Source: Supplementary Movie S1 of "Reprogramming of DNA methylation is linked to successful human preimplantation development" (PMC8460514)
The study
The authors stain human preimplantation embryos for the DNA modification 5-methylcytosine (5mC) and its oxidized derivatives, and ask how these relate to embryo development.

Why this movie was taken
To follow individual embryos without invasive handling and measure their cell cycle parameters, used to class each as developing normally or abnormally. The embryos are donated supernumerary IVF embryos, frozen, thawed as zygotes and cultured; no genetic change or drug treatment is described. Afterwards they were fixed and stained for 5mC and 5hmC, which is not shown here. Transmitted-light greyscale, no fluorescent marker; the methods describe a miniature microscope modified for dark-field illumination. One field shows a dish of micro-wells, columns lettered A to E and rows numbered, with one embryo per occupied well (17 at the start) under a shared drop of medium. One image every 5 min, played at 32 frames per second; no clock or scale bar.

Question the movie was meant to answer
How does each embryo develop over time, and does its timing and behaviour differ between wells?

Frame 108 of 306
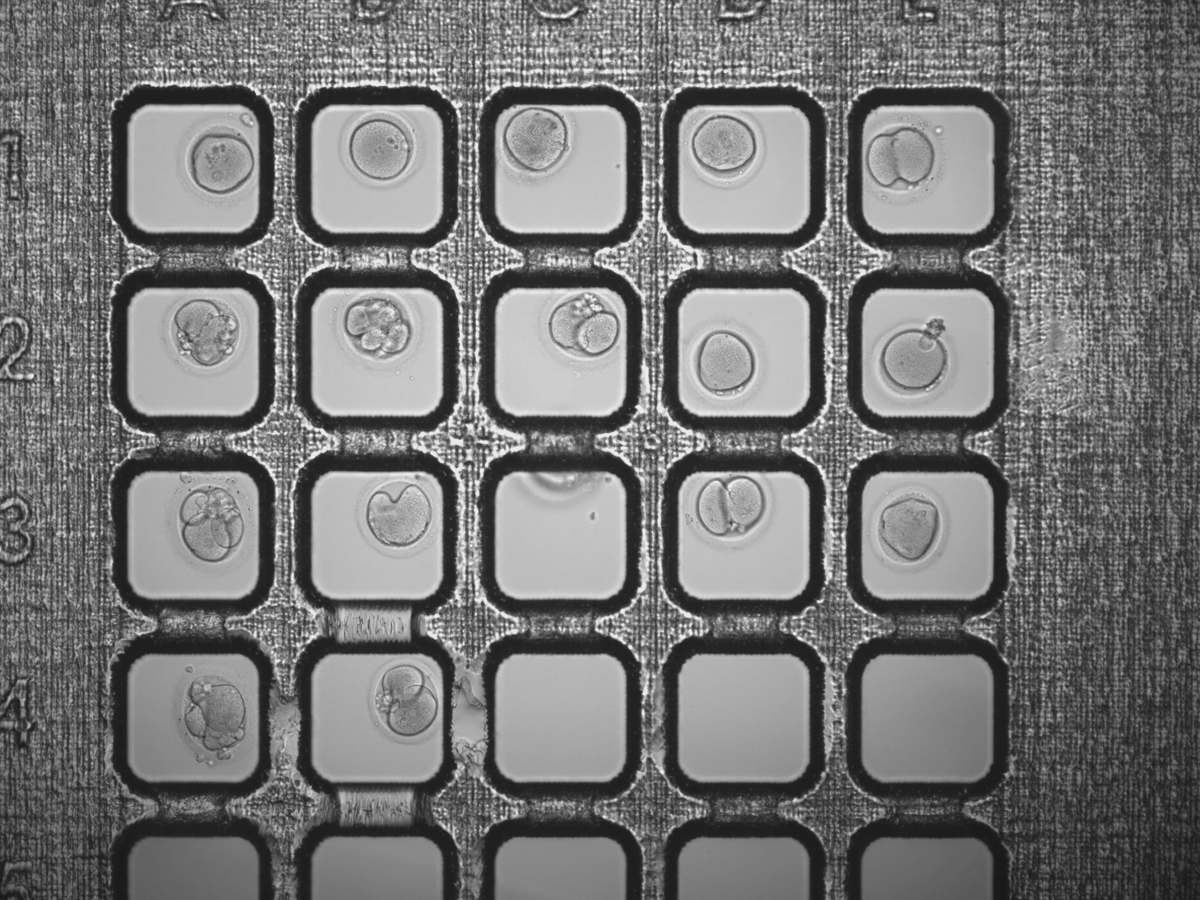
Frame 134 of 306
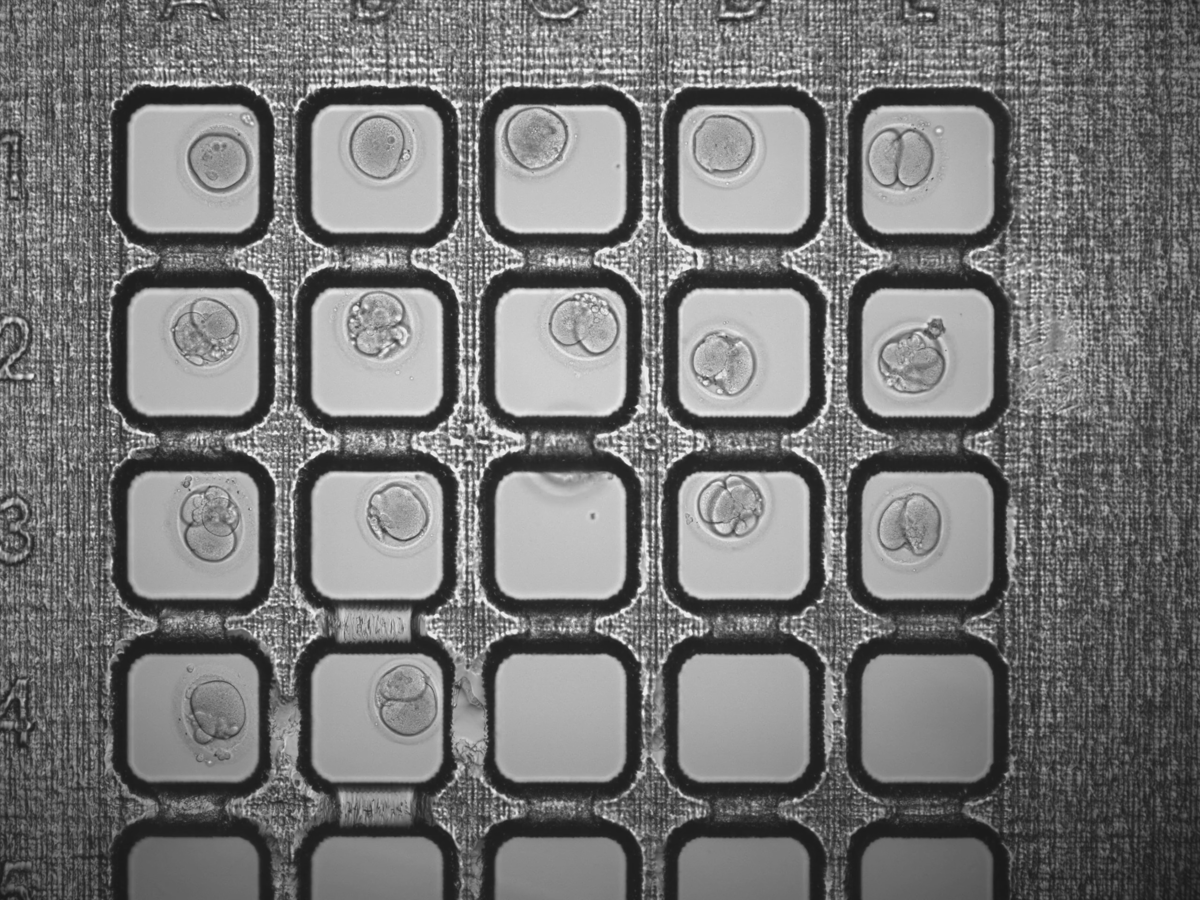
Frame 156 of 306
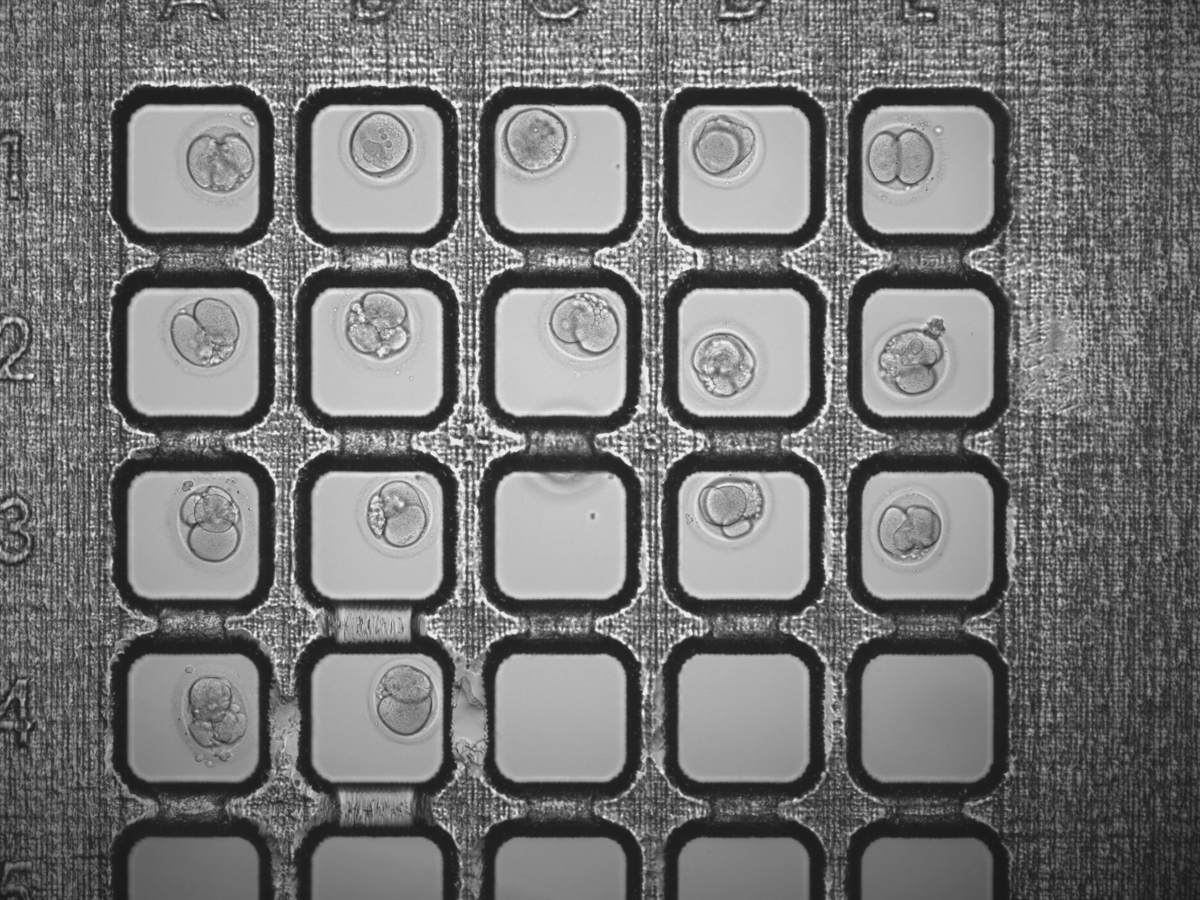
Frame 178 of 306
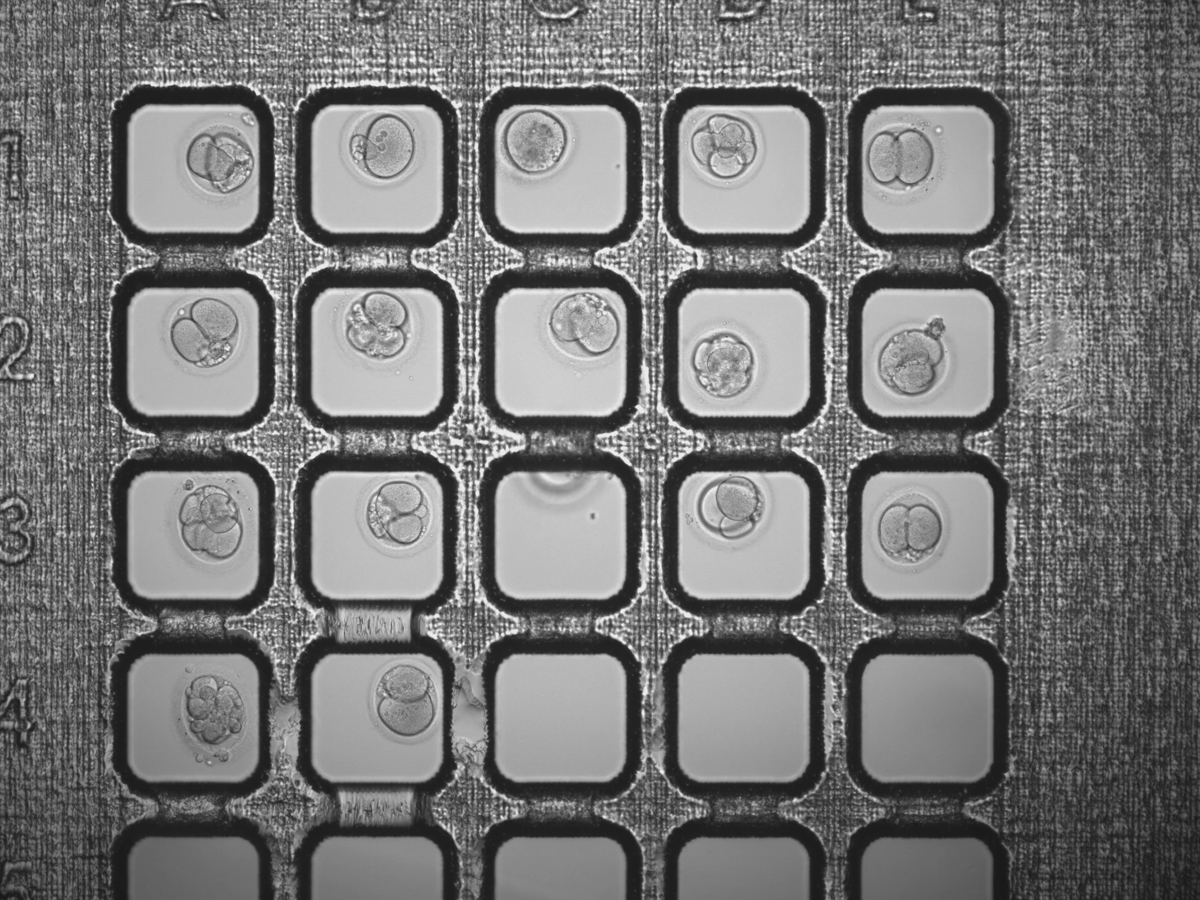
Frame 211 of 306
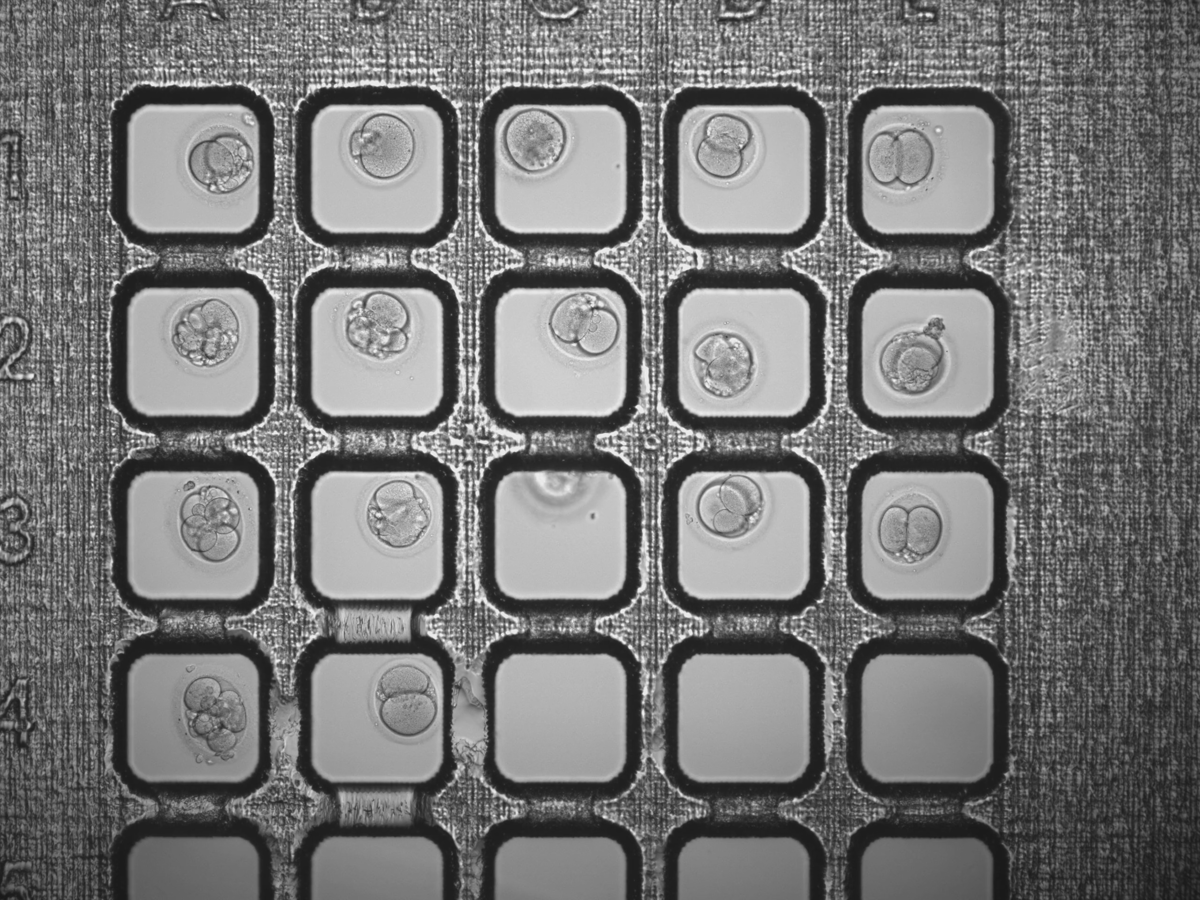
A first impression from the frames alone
A fragmented embryo consolidates to a nearly two-cell form, then shatters again within about 90 minutes. Seen: A2 is a cluster of unequal bodies at frame 131. By frames 156-183 it shows two large smooth cells beside a small granular cluster. At frame 192 one of them is broken up, and by 201-210 most of the embryo is small bodies. B2 looks similar but slower: many lobes at 105-122, one growing smooth cell at 175-262, then a ring of fragments at 284. Known: fragments can be reabsorbed, and cortical tension changes between interphase and mitosis. Inference: fragmentation may be a reversible state that follows the cell cycle, with pinching near mitosis and reabsorption in interphase, rather than one-way decay. A single count of fragments would then depend strongly on when the embryo is viewed.

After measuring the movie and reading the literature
Some embryos fragment, partly tidy up, fragment again
In two of the five embryos in this movie that fragmented at their first division and could be followed into a second, the embryo clearly became smoother between divisions and then broke into new fragments, one cell after the other.

The general claim, that fragmentation is a reversible state following the cell cycle, is not established here. Among the five S1 embryos that fragmented at first cleavage and were followed into a second, the rise in surface complexity at the second division falls short of significance (0.079 against 0.026 at random times, p=0.055). The result over all eight two-division wells (p=0.001) is carried by three that divide mostly tidily, so it largely shows that dividing embryos change shape. Membrane continuity and cell cycle sensors, the decisive tests, cannot be applied to this movie.

The observation itself is sound. A2 is a mixture of lobes and granules after a disordered first cleavage, becomes two large smooth cells beside a small cluster by 150-156, and holds that form to about 180. A new boundary crosses the lower cell at 188-190, the upper cell follows at 198-206, and fragmentation then lasts to the end. Its texture index runs 0.71, 0.51, 0.87, without drift or focus change. B2, offered as a second example, hardly recovers.

By eye the whole sequence is clear in two of five testable S1 wells, A2 and C2. D3 returns mostly to lobes, E2 roughens before its division, and A3 shows no convincing cycle. In S2, D2 shows it clearly and B1 weakly, while C2 and D1 do not recover substantially.

C2 is the best timed. Its right nucleus disappears at about 188-196; the cell stays smooth for some three hours, then furrows and sheds fragments at 228-236, while its sister waits until 248-264. For that cell, cytokinesis fits better than nuclear loss. D1 shows recovery alone: about six lobes become two smooth cells within 30 frames.

Whether fragments fuse back is untested. Lobes that never separated may simply relax, and A2's turning and overlapping outlines could hide some. A2's interphase nuclei are unresolved and the paper tables it as arrested with two blastomeres, so its second round may be a failed division.

I found no description of these dynamics in the paper's passages, Fig. 4, Supplementary Fig. 3 or tables. Reviews already describe internalised fragments, transient alongside definitive fragmentation in one embryo, abnormal cytokinesis as a source, and grading that depends on viewing time. What remains is a small addition: refragmentation seen sister by sister in two embryos, one of them dated against nuclear loss.

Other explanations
Rotation or overlap hiding fragments: contributes in A2 (132-146, 178-186) and E2 (218-222); poor for D1 and for C2's cell-by-cell onset; ~0.3 as main cause of A2's consolidation, ~0.05 for its refragmentation.
Pseudo-fragments: connected lobes or blebs that relax and never separated. Fits D1 and D3 well; not excluded without a membrane dye; ~0.5 for the recovered part, and compatible with the best explanation.
Ordinary division geometry: any cleavage makes the outline more complex and then settles. Tidy wells carry the alignment test, so this explains much of the group statistic; it does not explain the new small bodies in A2, C2 and S2 D2.
Degeneration of an arrested embryo: fits A2's lasting late fragmentation and its table label, not the earlier recovery or sequential break-up; ~0.3 for A2's second episode.
Focus or frame artefact: <0.02.

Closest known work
Nearest opened: PMC11092204 (passages), a review. Fragments are dynamic, expelled or reintroduced as the embryo divides; Hardarson 2002 filmed internalisation; Van Blerkom separated definitive from transient 'pseudo-fragmentation', often both in one embryo at different stages; viewing time alters the grade; Chavez 2012 linked fragmentation timing to meiotic or mitotic error, at the one-cell stage, in interphase or after first cytokinesis. Same: reversibility and the grading consequence. Left as new: only the sister-by-sister second episode (2 of 5 wells), with one cell in C2 timed against nuclear loss.
PMC8836137 (opened, passages): the same facts, with abnormal cytokinesis as a cause.
PMC10875028 (opened, passages): a fragment can be reabsorbed by its blastomere of origin.
PMC4831697 (opened, passages): fragmentation as a division behaviour class; no reversible cycle in the passages read.
Hardarson 2002, Van Blerkom 2001, Chavez 2012 and Stensen 2015 were not opened; known through the reviews.

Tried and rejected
A smooth-area index showed the same A2 dip and recovery but fell to zero in many wells and its row-1 masks caught the well wall; replaced. First A1 and D1 crops missed the embryos and were redone. Nuclear envelope loss as trigger: rejected for C2's one dated cell. Full recovery in all embryos: rejected (B2; S2 C2, D1). My earlier reliance on the 8-well alignment as evidence about fragmentation: narrowed, because tidy wells carry it and the fragmenting subset gives p=0.055. D3 as a full fragmentation cycle: dropped to a shape cycle after closer viewing. B3, tabled as an arrested zygote, changes between two lobes and one and was left out. Searches for a division-locked cycle found no direct match, covering only titles and abstracts of open papers.

